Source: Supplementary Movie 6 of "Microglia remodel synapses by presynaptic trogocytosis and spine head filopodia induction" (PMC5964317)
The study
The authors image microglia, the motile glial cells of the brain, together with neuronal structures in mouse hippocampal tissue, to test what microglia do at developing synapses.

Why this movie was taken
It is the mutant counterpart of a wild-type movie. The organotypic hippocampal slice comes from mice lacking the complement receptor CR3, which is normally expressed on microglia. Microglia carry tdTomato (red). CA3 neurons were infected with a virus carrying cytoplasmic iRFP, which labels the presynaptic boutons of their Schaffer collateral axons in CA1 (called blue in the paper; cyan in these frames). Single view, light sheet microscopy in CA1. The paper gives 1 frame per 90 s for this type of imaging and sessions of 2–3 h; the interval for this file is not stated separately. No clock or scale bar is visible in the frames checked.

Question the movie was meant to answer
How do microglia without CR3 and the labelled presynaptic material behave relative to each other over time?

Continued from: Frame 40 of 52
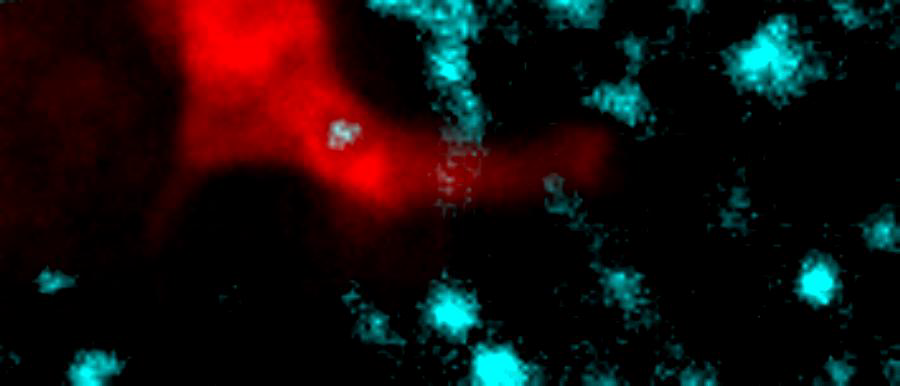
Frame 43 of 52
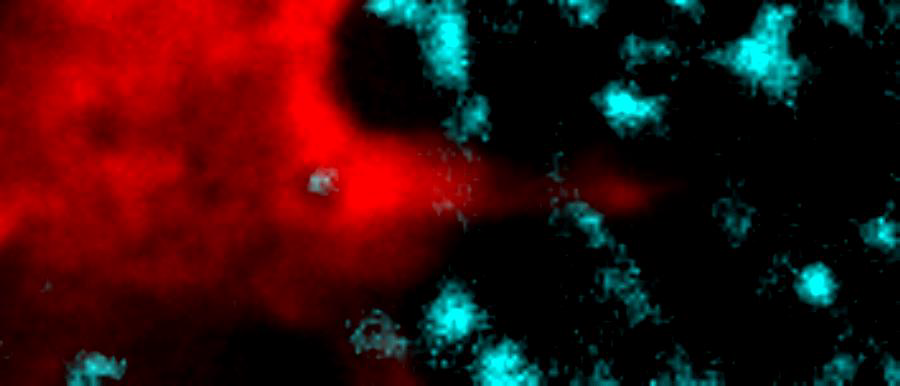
The microglia lacking CR3 keeps the iRFP spot inside its base, which strengthens the case that it has taken up presynaptic material. The spot stays compact and within tdTomato in every frame, shifting by about its own width per frame while neighbouring boutons hold their positions, so it is not simply an axon in place behind the cell. Its jitter could reflect a phagosome jostled by cytoplasmic flow; no acidification or digestion can be read from its varying brightness.

What happened to the source bouton is less clear. A bright iRFP patch appears outside the cell near the bouton's last position in frame 41 and lies almost exactly there, dimmer, by frame 43. It could be a remnant, as partial engulfment would leave, or label shifting along the axon, which would leave the spot's origin open.

Meanwhile, the trunk narrows, then a broad sheet fills the opposite side and a mesh-like lamella sweeps far into the presynaptic field for one frame. The lamella's retreat to a thin process exposes the two boutons it covered, still labelled, so contact alone does not lead to wholesale removal. The isolated bouton stays visible at the sheet's edge.

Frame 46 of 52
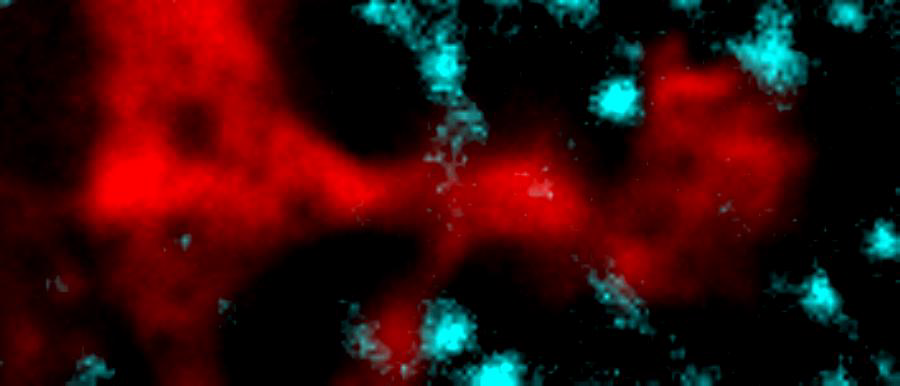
The microglia lacking CR3 carries its iRFP spot deeper, further evidence that it has internalised presynaptic material. In frame 44 the spot lies in a tdTomato-poor pocket farther from the bouton row, as expected for a phagosome that excludes cytoplasm, and by frame 45 it has moved up toward the trunk, while the boutons stay put. Similar pockets without iRFP are probably vacuoles, so a pocket alone does not show cargo. By frame 46 the spot is no longer certain: a smaller speck farther in may be it, reduced or partly out of focus, but digestion cannot be inferred. The patch that lay near the source bouton's old position in frame 43 is gone by frame 44 with no tdTomato over it, so it was not a stable remnant and may have been label moving along the axon.

Meanwhile, the cell withdraws from the row to a thick wedge, regrows a tapered process, then extends it within one frame into a broad lamella between the brightest bouton and its neighbour. A side branch enters between the lower boutons. The bright boutons remain labelled; a weaker one under the lamella is reduced to specks, possibly masked. The isolated bouton, dimmer under tdTomato in frame 44, brightens when uncovered in frame 45, as masking predicts.

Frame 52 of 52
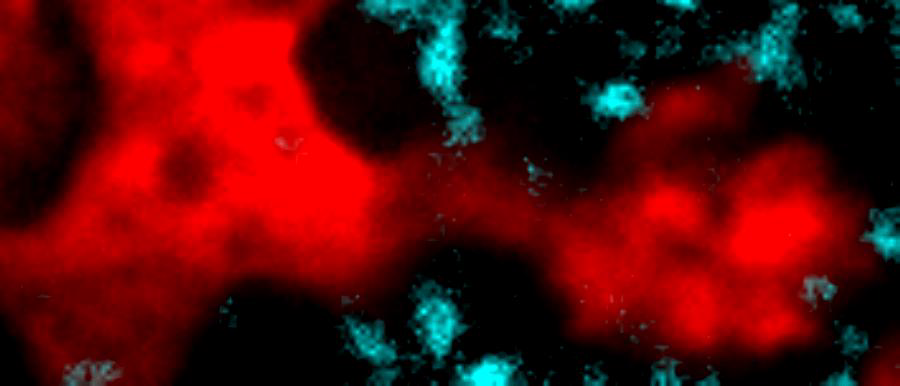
The microglia lacking CR3 still holds its iRFP spot, now the movie's strongest evidence that it has internalised presynaptic material. The doubtful speck of frame 46 becomes a bright, compact spot in a tdTomato-poor pocket at frame 47, about two-thirds the area of the bouton it may have come from, so its dimming was probably focus or masking, not digestion. It then wanders within the cell, back to the process base by frame 51 and up into the swollen trunk, faintly, by frame 52. Such reversals are not steady inward transport; in macrophages, small phagosomes also move strongly in both directions, partly by actin-based motility (PMC5719076). Cytoplasmic flow could contribute.

Meanwhile, the process retracts, re-extends and rebuilds a ruffled, lobed ending in the bouton field. The brightest bouton dims beneath it and, largely uncovered at frame 52, regains only about half its frame 48 signal. An untouched bouton has dimmed about as much since frame 45, so contact need not be the cause. The far bouton recovers once, then fades under the final lobe; its fate, like that of a weaker covered bouton, is unresolved.

CR3 therefore appears dispensable for motility, contact and probably some uptake here. The spot's origin remains inferred, and one cell cannot show whether uptake is less frequent than in wild type.

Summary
Microglia survey neuropil by actin-driven extension and retraction of processes, and may take up pieces of the boutons they meet. Times assume 90 s per frame, about 77 min in total. This CR3-lacking microglia stayed highly motile, replacing lobes, sheets and branches within single frames, although movement through depth probably contributed. Until frame 29 (42 min) it mostly probed near the bouton row, with one deep, forked entry at frames 15–17 (21–24 min). From frame 30 (43.5 min) it repeatedly reached the brightest bouton, and weak boutons beside its process shifted locally. Most covered boutons reappeared, because iRFP is strongly suppressed in these images wherever tdTomato is bright: overlap masked rather than removed them. The lower weak bouton was the exception: after close association from frame 34 (49.5 min), its site was empty, though uncovered, at frame 40 (58.5 min), when an iRFP spot appeared in the process base. An iRFP patch outside the cell returned near that site at frames 41–43 and was gone by frame 44. The spot inside remained, with one uncertain sighting at frame 46, and was last seen, faintly, in the trunk at frame 52.

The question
The movie answers partly. Without CR3, this microglia still approaches, overlaps and probably contacts presynaptic boutons (frames 15–17, 30–35 and 52). Most boutons survive: frames 18 and 35 show them uncovered and in place. Frames 34–40 suggest uptake of presynaptic material, and frames 40–52 support internalisation because the spot moves within tdTomato, at times in a pocket that excludes it, while neighbouring boutons stay put. CR3 is therefore probably not essential for such uptake. In the wild-type companion movie the hand-over is easier to follow: a label stretches across a process, splits, and one piece moves toward the cell body over successive frames while a bouton remains. Here the origin is inferred across a one-frame jump, a spot already in the base could have been hidden by bright tdTomato, and the brief patch near the old site could be a remnant or label moving along the axon. A single view cannot exclude overlap in depth. One cell gives no rate, so reduced or slower uptake relative to wild type remains possible. Other work is mixed: complement influences microglial trogocytosis of axons in frog tadpoles (PMC7963485), whereas mice lacking CR3 show no deficit in synaptic pruning in developing cortex (PMC10629900).

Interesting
First, the iRFP spot moves back and forth: away from the row at frame 44, toward the trunk at 45, farthest in at 47, back to the base by 51, then into the trunk. Small phagosomes in macrophages move in both directions (PMC5719076), so motor-driven or actin-based transport is plausible, as is cytoplasmic flow. I am moderately sure of the movement, less of its cause; faster volumetric imaging with a lysosomal marker and separate microtubule and actin inhibition would test it.

Second, weak boutons shift toward the trunk beside the advancing process at frame 30 and only partly return at frame 31, suggesting that microglia push or hold synaptic tissue. Confidence is low: one-sided masking could mimic much of the upper one's shift, though not the lower one's, and axonal movement or focus remain possible. A postsynaptic label, three-dimensional tracking and actin inhibition would help.

Third, the brightest bouton, approached repeatedly, is dimmer at frame 52 although largely uncovered, whereas a weak bouton nearby became brighter from frame 40. An untouched bouton also lost about half its signal late in the movie, so bleaching, focus or flicker is at least as likely as an effect of contact. Volumetric iRFP measurements in contacted and uncontacted boutons, in both genotypes, would test it.

